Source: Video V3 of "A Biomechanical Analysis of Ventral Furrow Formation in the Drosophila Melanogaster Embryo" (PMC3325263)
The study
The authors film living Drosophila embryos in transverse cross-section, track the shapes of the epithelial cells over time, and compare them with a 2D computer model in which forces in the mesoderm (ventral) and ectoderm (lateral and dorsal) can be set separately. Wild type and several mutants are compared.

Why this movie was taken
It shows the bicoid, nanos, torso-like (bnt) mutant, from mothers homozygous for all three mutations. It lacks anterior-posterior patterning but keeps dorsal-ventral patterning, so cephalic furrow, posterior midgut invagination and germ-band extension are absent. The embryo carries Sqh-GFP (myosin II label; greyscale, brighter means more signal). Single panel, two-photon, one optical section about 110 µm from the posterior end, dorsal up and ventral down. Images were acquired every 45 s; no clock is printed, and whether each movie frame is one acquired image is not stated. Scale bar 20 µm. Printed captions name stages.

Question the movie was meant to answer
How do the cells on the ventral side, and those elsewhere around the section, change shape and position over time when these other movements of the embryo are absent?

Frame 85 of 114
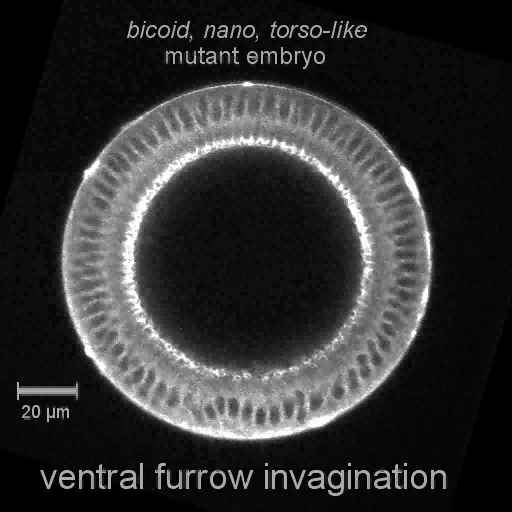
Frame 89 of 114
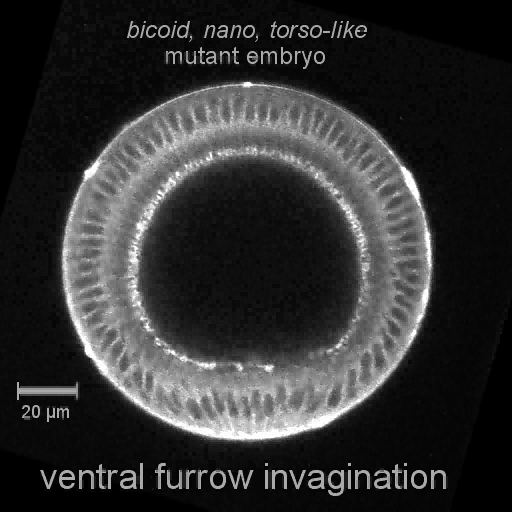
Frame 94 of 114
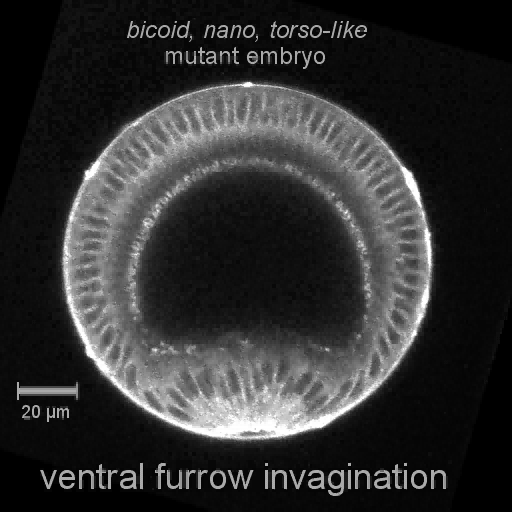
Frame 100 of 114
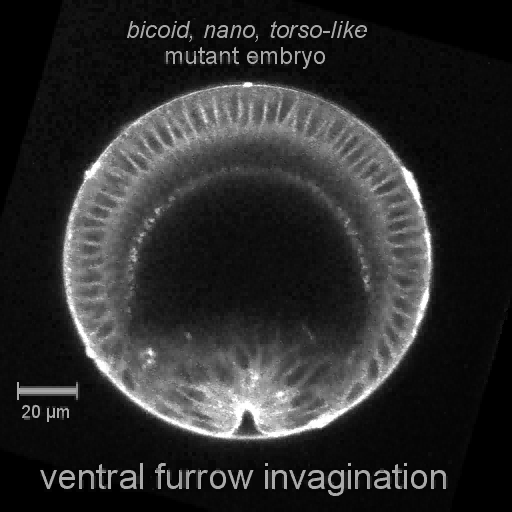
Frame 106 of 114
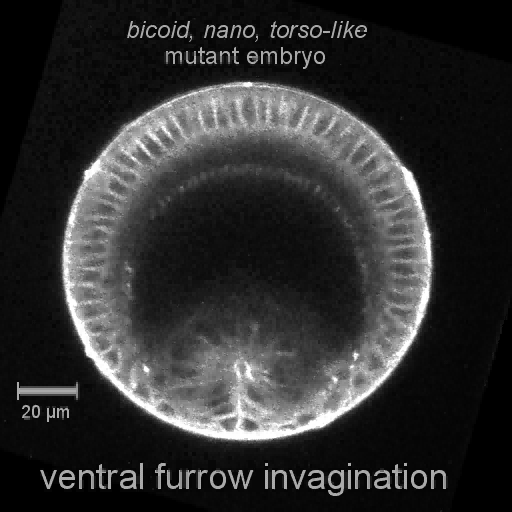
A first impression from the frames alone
Dorsal and dorsolateral cells develop a dark basal compartment that early ventral furrow cells lack. Seen: from about frame 88 the dorsal cells have a bright zone beneath the nuclei, then a dark band, then the basal Sqh-GFP line. The dark band widens as these cells lengthen. Ventral cells at frames 88-91 stay fairly evenly bright down to their bases. The notes do not explain this layering. Inference: dorsal furrows may advance past the peripheral cytoplasm and enclose yolk- or lipid-droplet-rich material that excludes Sqh-GFP, while ventral furrows stall before reaching it. Basal sorting of droplets or organelles is another possibility. Late dorsal growth would then add different contents, not simply more of the same cytoplasm.

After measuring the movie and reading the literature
Dim cell bases lie where signal already faded
In this mutant fly embryo the inner ends of back and side cells look dim in the myosin channel, but on the back and upper sides the same depth was already at least about as dim, relative to shallower cytoplasm, before the cell boundaries grew that far; what fills the dim zone is untested.

What the dim zone contains cannot be tested here: the only label is myosin, with no marker for membrane, droplets or yolk. One test of my own explanation, that the brightness profile is fixed in time, also failed in part.

Fly blastoderm cells form as membranes grow inward from the surface, led by a bright myosin ring. The first reader saw that late in this bnt embryo dorsal cells have a bright layer under the nuclei, then a dark layer, then the basal myosin line.

That layering is real: at frame 88 it is present in 12 of 12 dorsal and 14 of 14 dorsolateral blocks. Its relative brightness dorsally falls from 0.81 to 0.32 between frames 85 and 100 as the front moves from 21 to 29 um. The regional claim is weaker. Lateral cells have it in 12 of 12 blocks. Ventral cells 21 to 23.5 um tall dip to 0.77, below dorsolateral (0.84) and lateral (0.83) cells; only dorsal cells are darker, 0.67.

The useful comparison is with earlier frames. Signal already faded inward before the front arrived. At frame 97 all 12 dorsal and all 13 measurable dorsolateral blocks keep at least 0.85 of that earlier relative brightness; so do 32 of 32 measurable non-ventral blocks in concertina/t48 at frame 50. Nothing there became darker. The bright ring moved through an already dim zone and faded, leaving a visible gap.

Limits are clear. Dorsal cells end brighter than the old profile, with 0 of 12 blocks matching it. In lateral bnt cells only 5 of 9 blocks reach 0.85 at frame 97, so some later darkening there is possible. Early and late gradients correlate poorly by sector. Wild-type dorsal cells of similar height show almost no dip, perhaps hidden by their brighter ring.

The band is not special to bnt: it is clear in armadillo and concertina/t48 and shallow in wild type, with 10 of 14 dorsolateral blocks at frame 22.

The gradient's cause is inferred. Yolk may dim deep points in end-on imaging, but ventral tissue is brighter than before at such depths in 5 of 5 measurable blocks at frame 91, favouring composition. The paper's own plots show bnt cells gaining area while yolk loses it, so the reader's idea of cells advancing past cortical cytoplasm fits. Droplets beneath nuclei are known, but sorting is neither needed nor excluded. The paper prints the band in Figure 4 without comment in the passages read.

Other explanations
1. Basal sorting of droplets or other organelles that exclude myosin (about 15% as main cause). For: wild-type blastoderm has many droplets basal to nuclei; bnt lateral cells end darker than before. Against: dorsal and dorsolateral bands are not darker than before the front. No droplet marker, so untested.

2. Purely optical loss (about 15%). For: end-on two-photon imaging, NA 0.8, 110 um deep; deeper points lie under more yolk (inference). Against: ventral tissue at the same depths is bright, though it also displaces overlying yolk. No depth standard, so not excluded.

3. Loss of cytoplasmic myosin near the basal ring rather than excluded volume (about 10%). For: myosin is the only label and the lateral band deepens at nearly constant height. Needs free GFP.

4. Band outside the cells: unlikely, since the paper places basal nodes at the inner edge of the bright basal myosin line, but there is no membrane marker.

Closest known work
Nearest: PMC10449164 (opened, passages): wild-type blastoderm has many lipid droplets basal to nuclei, and droplets go to peripheral cells while glycogen and yolk vesicles stay central. Same: layered contents along the apical-basal axis. Differs: droplets labelled directly; no myosin-dim band, bnt embryo or dorsal-ventral comparison in passages read.
PMC5511145 (opened, passages): ER and Golgi occupy the cortex to about 20 um; mitochondria denser below nuclei. Same: finite cortical layer of similar depth. Differs: syncytial stages, other labels.
PMC11586522 (opened, passages): cells stay open to the yolk through cellularisation. Same: a route for deep material. Differs: no band in passages read.
PMC9081377 and PMC4011086, opened, passages: no such band found.
PMC3325263 is the source: it plots yolk loss and cell growth and prints the band unmentioned.
Left as new: only the description and timing of the Sqh-GFP-dim basal zone and its match to an earlier gradient.

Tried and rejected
A fixed radial profile as the full explanation: rejected for dorsal cells (0/12 blocks within 0.8-1.25 at frames 91-100) and for part of the lateral cells. A strictly dorsal band: rejected (lateral 12/12 blocks). Sector-wise correlation: weak. First circle fit was off-centre, redone. A check outline and scale were wrong (caption taken as scale bar), so its depths are not used. Automatic scale bar failed for the main movie; about 60 pixels per 20 um was read from the supplied sheets. Ventral fronts after frame 91 in bnt, and ventral cta/t48, are mostly unmeasurable and not used. A first draft said wild type lacks the band and ventral cells stay clearly brighter; the block counts weakened both.

